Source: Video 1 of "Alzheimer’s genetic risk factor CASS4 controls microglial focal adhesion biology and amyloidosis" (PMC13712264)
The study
The authors delete Cass4, which encodes a scaffold protein of the Cas family, in mice, either in the whole body or targeted to microglia, and test what this does to amyloid pathology, behaviour and microglial responses.

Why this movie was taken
It is the control recording (Ai6 Cass4 WT: Ai6+/- Cass4+/+ Cx3cr1-ERT2Cre, Cass4 intact) for a laser-injury test in living mice; a companion movie shows mice with microglia-targeted Cass4 deletion. Tamoxifen chow at weaning, then about a month of normal chow, leaves long-lived microglia labelled with the Ai6 reporter (green). Two-photon imaging through a cranial window under light isoflurane, 100-200 µm below the surface of the somatosensory cortex; maximum projection, single panel. The white circle at the start marks the laser injury site. The printed clock runs from 0 to 40 minutes; the frame interval is not stated. Scale bar 20 µm.

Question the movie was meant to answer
What, if anything, do Cass4-intact microglia and their processes do over 40 min after a focal laser injury, where and when?

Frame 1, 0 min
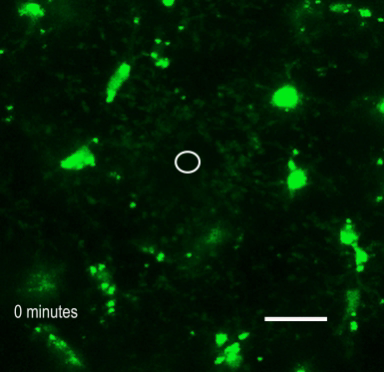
Microglia, the resident immune cells of the cortex, each hold a territory that they survey with fine, motile processes while the soma stays largely in place. Here tamoxifen-driven Cre has switched on the Ai6 reporter, ZsGreen, in Cx3cr1-lineage cells. It fills cells and marks their shape, but does not report Cass4 level, calcium or activation. In other studies, focal laser damage releases ATP and related nucleotides, which microglia sense largely through P2Y12; nearby cells then remodel actin and send processes to wall off the damage within minutes. Cass4 encodes an adhesion-type scaffold that could plausibly influence such remodelling, so this Cass4-intact control sets the normal response.

At 0 min the microglia show no focused response. The nearest bright somata lie roughly 35 µm from the marked site on several sides, so a response would have to cross that gap. Between them is a faint, speckled mesh, probably thin processes cut by the imaging volume, with no convergence on the circle, whose interior is dark. The compact bright bodies are somata; the elongated, clumpy ones may be vessel-associated cells, and the scattered puncta could be reporter aggregates, process fragments or autofluorescent lipofuscin. A single frame cannot show whether the processes are already moving.

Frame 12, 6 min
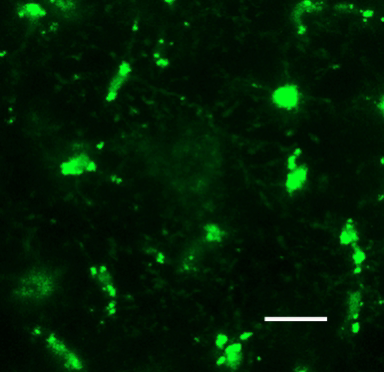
Microglial processes around the wound begin to converge on it as a closing front, while their somata hold position. The opening image is simply held until about 2.5 min, so movement before then cannot be judged. After that the speckled mesh bordering the dark site draws into a faint ring about 25 µm across. Its brightest zone moves from about 11 µm to 7 µm from the site's centre between 4 and 6 min, roughly 2 µm/min, most clearly on the sides of the round, oval and slender cells. Thin, straighter strands point inward from those cells.

Nucleotides spreading from damaged cells probably bias actin assembly toward the wound side of each arbor, so branches extend without the cell migrating. In other laser-injured mouse cortex, processes also form a ring that closes at about 1.6-2.6 µm/min (PMC6513965). Lesion autofluorescence should be brightest at the core, yet here the centre is dimmer than the ring, which favours fine process tips as the source. A slight depth shift also sharpens a cell body beside the wound, so some strands may be newly in view and not newly grown.

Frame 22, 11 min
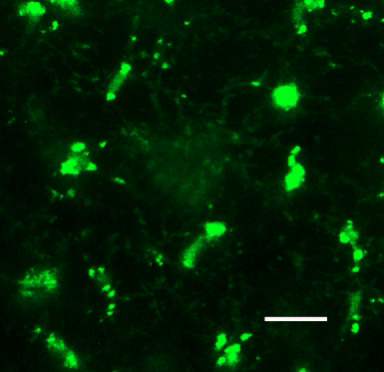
Microglial processes appear to have closed their ring and are now filling the wound, while the somata stay put. By about 7 min the dark centre is nearly lost, and the interior brightens steadily to 11 min. The outer width holds at about 25 µm, so this is infilling within a fixed area. Small clumps gather from about 7-8 min, mainly along the side facing the elongated and oval cells. Toward the round and slender cells, fine strands become curved and branched. The round cell's wound-facing process grows more distinct, with a bright swelling and a fork by 11 min. This fits local actin-driven extension and branching up a nucleotide gradient, with the swelling perhaps marking cytoplasm or membrane moving into the branch.

Most of the signal is still too diffuse to resolve into tips, so lesion autofluorescence may add to it; no closed barrier is visible. The elongated body beside the wound brightens strongly by 9 min, but a distant cell sharpens alongside it, favouring a continuing depth shift over migration or activation.

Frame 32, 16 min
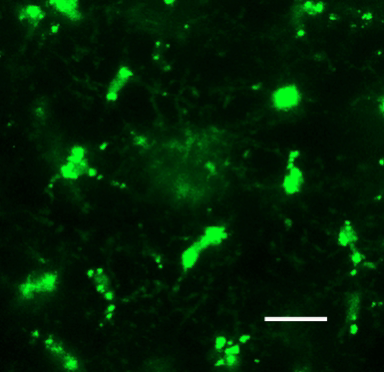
Microglial processes now seem to be accumulating at the wound itself, while the somata hold their positions. The haze stays about 25 µm across but brightens and gains structure: specks gather on the side facing the slender cell and round soma, two small clumps form just inside the margin facing the oval cell from about 13 min, and a patch nearest the elongated body brightens from 14 min. On the opposite flank, a beaded strand just outside the mass draws together into a small separate clump by 16 min. Separate, growing clumps are better explained by reporter-filled tips swelling and crowding together than by spreading autofluorescence alone, although a fluorescent lesion core may still contribute. Coverage is patchy, with no closed barrier.

The round cell's swelling dims and its fork is lost, weakening my suggestion that material was building up in that branch; retraction or loss of focus could explain it. The elongated body fills in and shows a fine tail pointing away from the wound, while a distant cell also sharpens, so this is probably continued depth drift, not directed growth.

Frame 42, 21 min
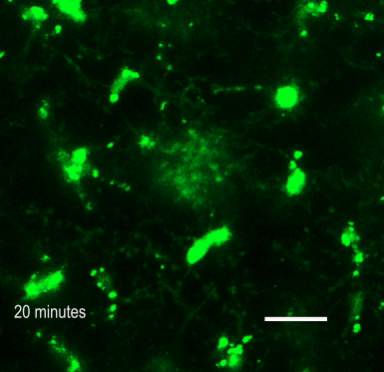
Microglial processes have probably now filled much of the wound, turning the separate patches into one granular, mesh-like mass by the printed 20 min, while nearby somata hold position. The patch nearest the elongated body and the specks on the opposite side stay distinct at first, then merge from about three minutes into the interval. The core brightens by nearly 80% while the mass tightens from about 25 to 21 µm across, so material is concentrating, not spreading. In another laser-injury study, normal microglia likewise covered the damage within 20 min (PMC4647842). This favours many reporter-filled tips interweaving over damaged tissue, though lesion autofluorescence may still underlie them. The inner clump becomes a bright crescent at 17 min, rounds into a small oval body by 18-20 min and then dims, perhaps a tip reshaping. Outside the mass, the satellite clump grows to about 5 µm across. I see no sealed barrier.

The round cell shows a thin, straight process nearly 20 µm long, directed to the tissue beside the wound, not to its centre. Its return makes loss of focus likelier than lasting retraction earlier. The elongated body's tail fades as its waist fills, again suggesting depth drift.

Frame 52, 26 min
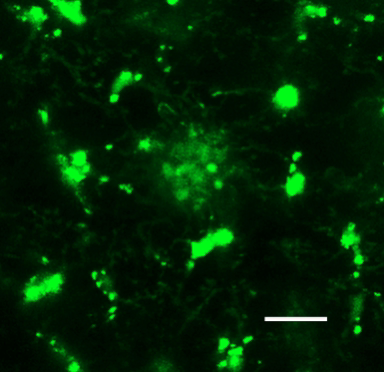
Microglial processes at the wound appear to be forming bulb-like endings, while nearby somata stay in place. A rounded body about 3-4 µm wide stands out by 22 min on the wound margin facing the oval, beaded cell. Beside it, the spot where the crescent had rounded up and dimmed brightens again by 23-24 min as a second body about 5 µm away. Broader clumps thicken on the opposite side and toward the elongated body. The mass stays about 20-21 µm across and its core brightens only a little further, so the accumulation is slowing. In other laser-injury studies, responding processes thicken their bulbous endings (PMC4424843), which fits these bodies; blebs from injured cells or autofluorescent debris could look similar. There is still no continuous wall.

Between the slender cell and the wound, the fine branching mesh thins and a hairpin-like loop is clear by 25 min, probably a reshaped branch, though focus may contribute. The round cell's process looks more continuous, but its tip does not advance, so not every nearby branch is extending into the lesion.

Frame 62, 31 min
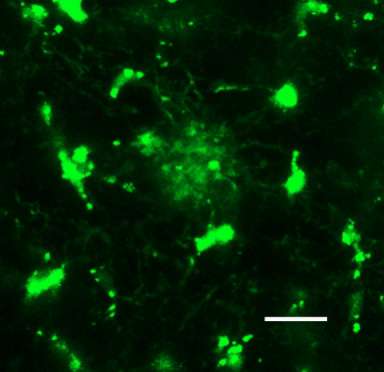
Microglial processes still occupy the wound but have stopped accumulating there: its brightness is level and the mass loosens only slightly, from about 21 to 23 µm across, while somata hold position. Several coarse clumps open into finer granular mesh. One of the two rounded bodies persists in place, while its neighbour dims from about 29 min and a thin, curved strand becomes clear along that margin. This suggests that one ending is fairly stable and the other fluctuates in shape or depth.

The elongated body shows a thin strand spanning the gap to the wound, clear from 29 min, so it may be a responding microglia and not only a vessel-associated cell. From about 28 min a second thin branch, about 15 µm long, runs from the round soma to the wound margin, and another strand links the oval cell's side to it. Nearby cells thus probably do reach the wound. The satellite clump more than doubles in area, to about 36 µm², and becomes ruffled, nearly reaching the mass.

Toward the slender cell, the hairpin lengthens and then loses a limb among returning branched strands. Distant puncta also appear, so focus drift probably contributes. No sealed barrier is visible.

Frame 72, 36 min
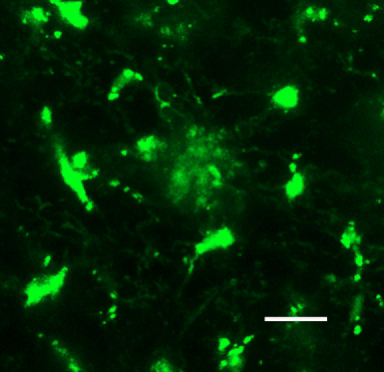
Microglial processes seem to have reached a plateau at the wound: they keep remodelling, but neither the brightness nor the width of the occupied area, about 22-24 µm, grows further, and nearby somata stay put. The rounded body remains in place, and its dimmed neighbour brightens again at the same spot from 34 min, so the pair reads as a short rod. This suggests two persistent endings whose shape or depth fluctuates. A thin strand beside them curves around a dark, rounded profile about 9 µm across at 33-35 min and is lost by 36 min.

Toward the slender cell, a nearly closed ring about 5-6 µm across appears at 33-34 min. It sits beside the hairpin, on the side away from the wound, while part of the hairpin's outline remains, so the two are probably separate. A second ring, about 5 µm across, appears on the round cell's wound-facing branch by 36 min. Processes may be curling around small round objects, but nothing shows engulfment. The satellite clump stays outside the mass.

The elongated body's strand to the wound fades as its waist fills and its opposite tail sharpens. Another spindle-shaped body fills in too, so depth drift probably contributes, and that strand remains weak evidence of a response. No sealed barrier is visible.

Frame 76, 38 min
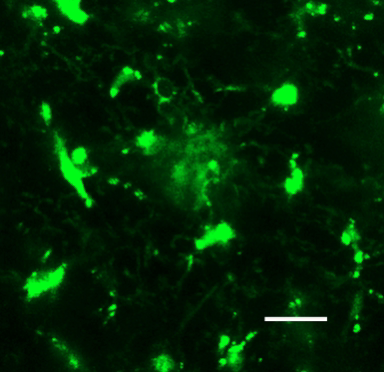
Microglial processes are still remodelling within an occupied area that is no longer growing, and nearby somata hold position. In the wound, the second of the paired bodies dims again by 38 min, leaving the first as a single round body at its usual place, while a thin, beaded strand resolves beside it and curves toward the margin facing the elongated body. This fits persistent endings with changing links between them; movement through the focal plane could look similar.

A strand bridging the wound edge and the elongated body is clear again at 37 min, together with that cell's opposite tail; by 38 min the tail looks shorter. Its repeated appearance in the same place modestly strengthens the case that this cell contacts the wound.

Toward the slender cell, the ring becomes more complete around a dark centre, now about 6-6.5 µm across, and the ring on the round cell's branch is distinct at 37 min. Processes may be wrapping small structures, but nothing is seen being taken up. The satellite clump stays separate, and no sealed barrier is visible.

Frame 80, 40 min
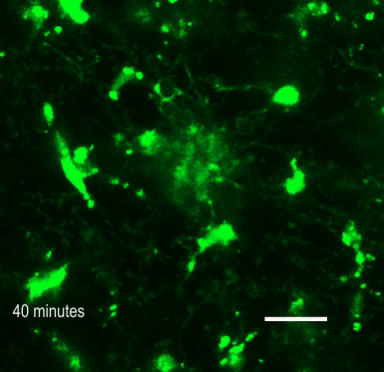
Microglia end the recording with a still-active mesh of processes at the wound, about 22 µm across, while nearby somata remain in place. The paired bodies are visible again at 39 min and flatten by 40 min without leaving their positions, and a fine strand appears along the margin facing the oval cell, consistent with continuing tip remodelling. Toward the slender cell, a bright curved strand where the hairpin lay is conspicuous at 39 min and much fainter by 40 min; the adjoining ring persists at about 6 µm without visible engulfment. The round cell's long process is now traceable almost back to its soma, so that branch probably belongs to it, and a ring remains on its second, wound-facing branch. The elongated cell's wound-facing strand and opposite tail are both visible.

Overall, this Cass4-intact control shows a front of probable process tips closing on the wound between about 3 and 7 min, infilling that continues to about 25 min, and then a plateau with remodelling, without soma migration or a visibly sealed barrier. Lesion autofluorescence may contribute, and Cass4's role requires comparison with the deletion mice.

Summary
Microglia survey the cortex with motile processes. In other studies, nucleotides released by laser-damaged cells act largely through P2Y12 to direct processes toward the wound while somata stay put. This movie fits that response. At 0 min the marked site is dark and the nearest bright somata lie about 35 µm away; that image is held until about 2.5 min. A faint ring then closes on the site, its crest moving from about 11 to 7 µm from the centre between 4 and 6 min, roughly 2 µm/min, within the 1.6-2.6 µm/min reported elsewhere for process fronts (PMC6513965). The interior then fills within a zone about 25 µm across, and patches merge by about 20 min into a granular mass, probably interwoven process tips. Brightness levels off near 25 min, and the mass stays about 20-24 µm wide to 40 min. Two rounded bodies keep their positions on one margin while one of them repeatedly dims and returns. Nearby somata do not migrate. Depth drift probably accounts for part of the apparent shape change.

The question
The movie largely answers this. Cass4-intact microglia probably send processes inward from about 3 min, close on the site by about 7 min, fill it until about 25 min and then remodel there. The sequence is clearest when the dark site at 0 min is compared with the ring at 5 min, the filled haze at 11 min and the structured mass at 26 min. A ring that closes from outside with a dimmer centre is better explained by processes than by lesion autofluorescence, though few single tips can be followed and autofluorescence or focus may add signal. No sealed barrier is visible. In the companion deletion movie the marked site stays dark for 40 min, while here its displayed brightness rises about sixfold. That fits a weaker response without microglial Cass4, but it is one recording of each kind, the companion loses focus on several cells late, and the actual injuries cannot be compared; replicates are needed.

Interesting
A ring about 6 µm across appears at 33-34 min beside a hairpin-like strand between the slender cell and the wound, and persists to 40 min. A second forms on the round cell's branch by 36 min. Microglial processes may be wrapping cell bodies, small vessels or swollen debris. I am fairly sure of the rings, but unsure of wrapping. Neuronal and vascular labels with full z-stacks would test it.

A satellite clump condenses from a beaded strand at 11-16 min, reaches about 46 µm² by 33-35 min and never joins the main mass. It could be a second contact site, perhaps at a damaged vessel, or a cell coming into focus. Confidence is low; vessel dye and depth-registered stacks would separate these.

The round soma's longest process, nearly 20 µm long, points beside the wound and does not visibly advance from 21 to 40 min, while a second branch from the same soma reaches the wound margin from about 28 min. Branches of one microglia may therefore differ in responsiveness. Confidence is low to moderate; tracking branches in three dimensions with an extracellular ATP sensor would test this.

